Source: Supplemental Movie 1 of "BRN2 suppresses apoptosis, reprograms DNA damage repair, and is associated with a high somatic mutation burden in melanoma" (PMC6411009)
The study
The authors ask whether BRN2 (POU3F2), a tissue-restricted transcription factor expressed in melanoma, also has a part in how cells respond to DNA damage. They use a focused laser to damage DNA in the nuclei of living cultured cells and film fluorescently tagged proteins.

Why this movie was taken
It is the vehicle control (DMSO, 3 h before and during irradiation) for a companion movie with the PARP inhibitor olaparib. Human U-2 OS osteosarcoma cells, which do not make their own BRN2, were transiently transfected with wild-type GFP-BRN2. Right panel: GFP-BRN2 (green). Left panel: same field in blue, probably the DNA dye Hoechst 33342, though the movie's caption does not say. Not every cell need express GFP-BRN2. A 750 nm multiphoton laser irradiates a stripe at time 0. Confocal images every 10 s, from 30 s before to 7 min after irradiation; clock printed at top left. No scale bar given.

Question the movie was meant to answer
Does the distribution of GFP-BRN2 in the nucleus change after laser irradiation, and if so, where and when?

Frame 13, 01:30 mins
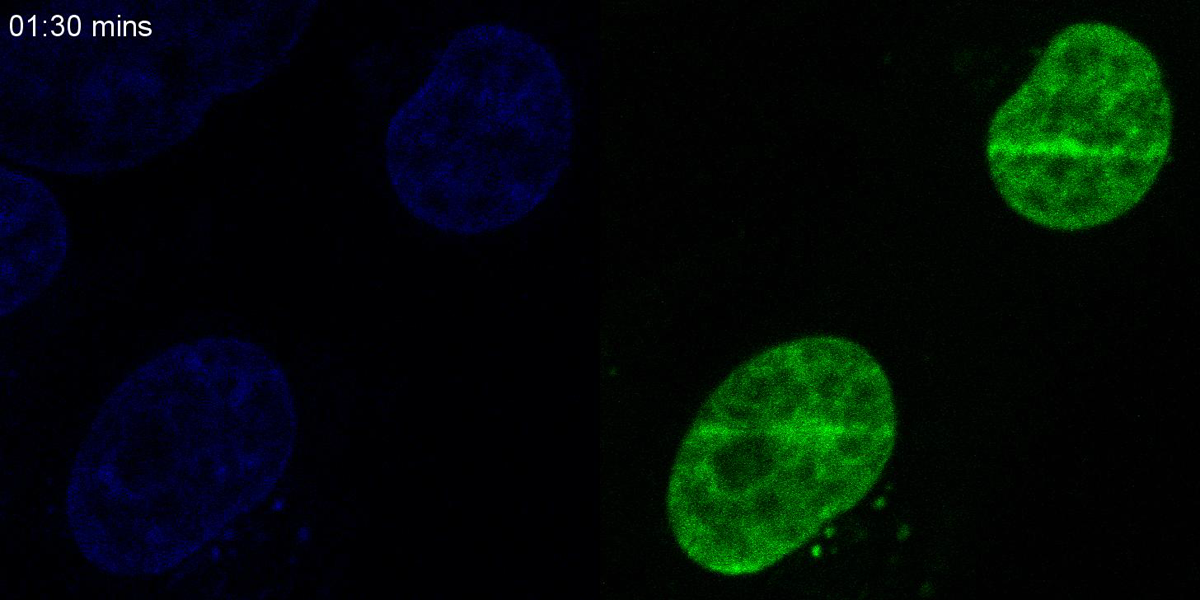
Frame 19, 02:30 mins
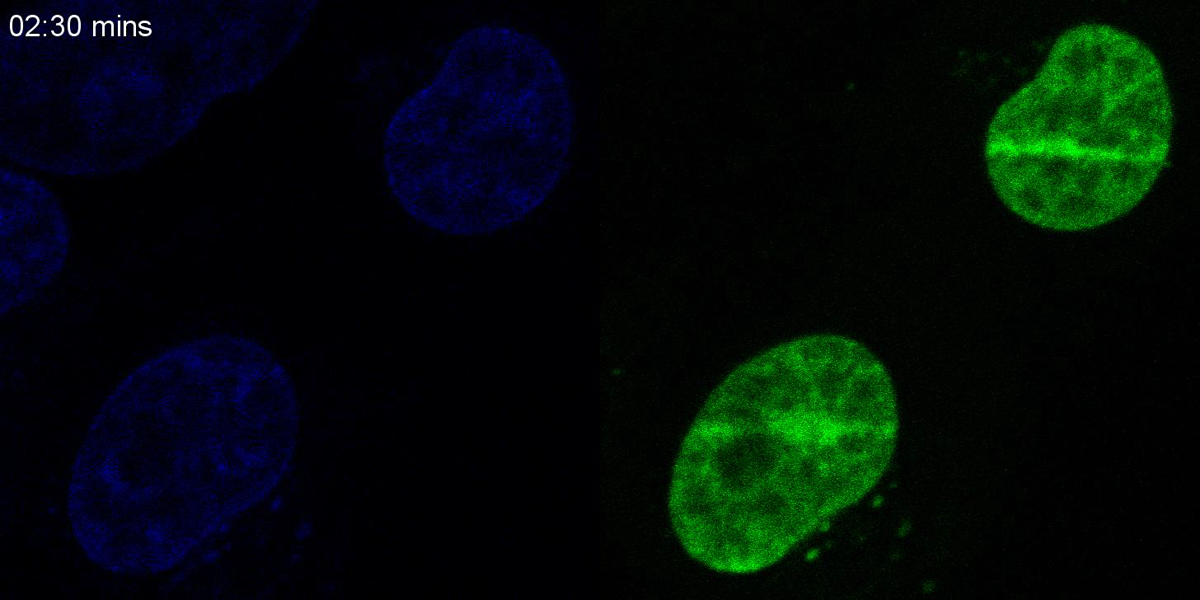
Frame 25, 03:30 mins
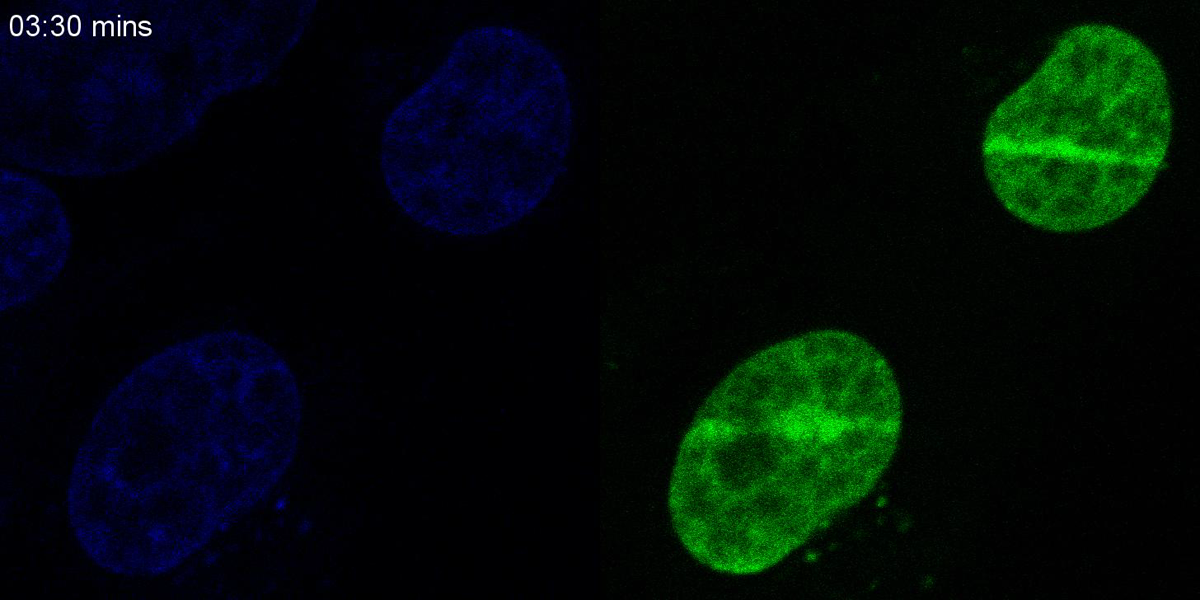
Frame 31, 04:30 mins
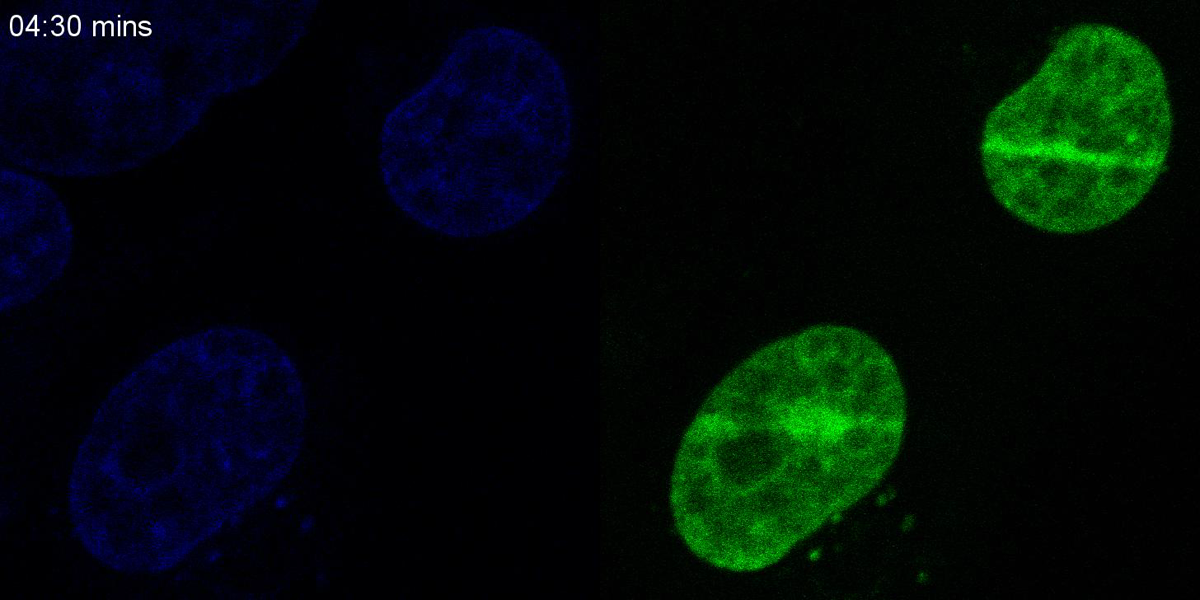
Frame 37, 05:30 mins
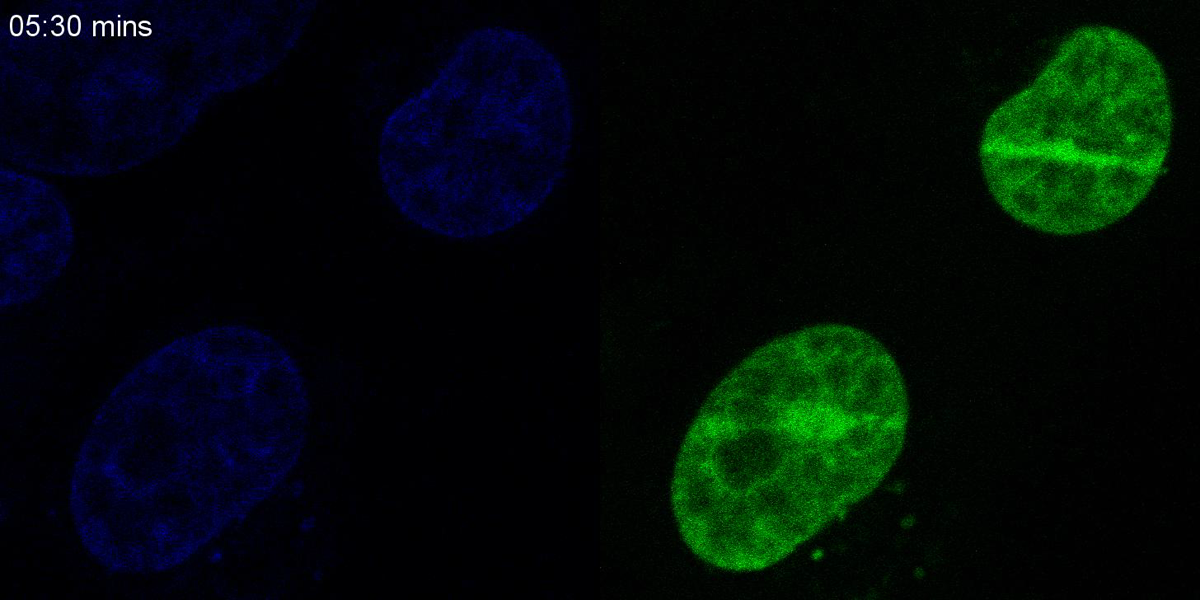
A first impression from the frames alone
One BRN2 track splits into a spreading patch and a segment that stays narrow. The frames show BRN2 first gathering as a thin line. The stretch in chromatin-rich nucleoplasm then swells into a broad, soft-edged patch, while the short segment running from the patch to the far nuclear edge still looks like a fine line late in the movie. The upper nucleus keeps a compact band throughout. Defocus of the whole nucleus should soften all segments together, so local broadening points to something in that chromatin domain. PARP-driven loosening or a spreading damage signal is known from other work and could act unevenly. A guess is that BRN2 follows a domain of connected chromatin rather than the laser line. A tilted track or uneven depth could still mimic this.

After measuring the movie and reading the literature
BRN2 spreads unevenly around a laser-damaged line
In one of two filmed nuclei, the protein BRN2 gathered on a laser-damaged line and swelled into a broad patch along one stretch, while other stretches widened less in absolute terms but by similar proportions; the cause was not tested.

The cause of this patch could not be tested: there are no z-stacks, chromatin label or PAR sensor, and the olaparib movie has too little BRN2 signal for a fair width measurement. What can be said concerns shape, in one nucleus.

When a focused laser damages a line of DNA, many proteins collect there within minutes. The first reader saw BRN2 form one line in the lower nucleus, then split into a swelling patch and a stretch that stayed thin. The patch is there, in 1 of 2 GFP-BRN2 nuclei here and 1 of 3 uninhibited wild-type nuclei across the movies. After registration its profile widened from 24 to 36 pixels, about 1.8 to 2.7 micrometres by my estimate of scale. Signal 11-20 pixels from its centre rose from 1.06 to 1.69 times the rest of the nucleus, against 0.97 to 1.06 beside the right segment. There is no splice or saturation.

The contrast is overstated. The patch was the widest stretch from the start, and the others widened too: left 1.32-fold, upper nucleus 1.26 to 1.36-fold where well measured, patch 1.46-fold [1.17-1.70]. The right segment reached about 15 pixels from 10.5, then narrowed. The reader's own test for refutation is nearly met for relative widening, though not for absolute spread.

The leading guess is that dense, Hoechst-rich chromatin took more damage and was then opened by PARP activity. The patch does lie on the densest part of its path, with the greatest Hoechst loss, and BRN2 recruitment needs PARP. But density does not predict width within the lower nucleus, the dense stretch of the upper nucleus did not widen more in proportion, and the dense stretch in movie 3 hardly widened. Under olaparib some Hoechst-loss zones and weak tag fits also widened, so widening is not shown to depend on PARP.

In the patch the Hoechst-loss zone grew only from 16 to 20 pixels while BRN2 grew to 36. This hints at spread past the irradiated line, but Hoechst exchanges between DNA sites. Focal drift is not excluded, though frame-to-frame texture is steady. Hoechst photoconversion cannot explain growth over four minutes.

The paper passages I read report only stripe intensity, and Figure 3B shows only the compact upper nucleus; Figure S3 gives no widths. Spread from dense into less dense chromatin, blocked by a PARP inhibitor, is reported for PARP1 (PMC12913851). This is at most a new case of a known kind, resting on one nucleus.

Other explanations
1. Proportional widening of a stretch that began wider (about 30%; compatible with the main account). FOR: ratios overlap. AGAINST: flank gain is much larger at the patch.
2. Tilt, depth or slow focal drift (about 15%). FOR: single plane; a ring-like structure to the right changes between f4 and f5; texture correlation with f1-4 falls from 0.98 to about 0.7; outline sharpness falls modestly in some sectors. AGAINST: consecutive-frame texture correlation stays at 0.92-0.95, and integrated signal more than doubles (16 to 44). Not excluded without z-stacks.
3. Hoechst photoconversion to green (under 5% as main cause). FOR: documented in U2OS with 405 nm laser (PMC6392149); may add to the weak line under olaparib. AGAINST: growth takes 4 min, and the olaparib line gains only 0.02-0.23 although Hoechst is bleached.
4. BRN2 follows a connected chromatin domain (about 5%). FOR: the patch stops at the nucleolus. AGAINST: any nucleoplasmic protein would.

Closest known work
Nearest, PMC12913851 (opened at passages): live HeLa, Hoechst-sensitised 405 nm laser; PARP1 signal starts in Hoechst-dense chromatin, then spreads into less dense regions; talazoparib prevents it; it cites photoactivated H2B work showing damaged domains expand within seconds to minutes. Left as new here: only that BRN2, after a 750 nm laser, can show a locally broad patch, in 1 of 3 uninhibited wild-type nuclei.
PMC4756852 (opened at passages): damage signals spread with dose after near-infrared laser, pan-nuclear, other proteins; it also found that Hoechst had no significant effect on XRCC1 or PAR signals, which counts against a Hoechst-dose account.
PMC6392149 (opened at passages): Hoechst photoconversion.
PMC3229488 (not opened): the POU factor Oct4 accumulates in UV-damaged chromatin. PMC11416226 (not opened): gammaH2AX and MDC1 spread beyond the damage site. The original Alc1 and H2B-expansion papers were searched for but not returned.

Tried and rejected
Ratio to pre-irradiation frames alone: box cut the nucleus and motion mixed texture into the ratio; redone in a check. Edge-width measure in a check returned NaN; replaced by gradient sharpness in a check. First bootstrap in a check failed on unnormalised intensities; redone in a check. Hoechst loss as a substitute photolabel: usable in the patch, too noisy elsewhere (upper mid-left 1.69 [1.02-2.36]). Fits above the nucleolus and at nuclear edges were unstable. DNA density as a predictor of widening: positive for late width in the upper nucleus, not in the lower nucleus or movie 3.

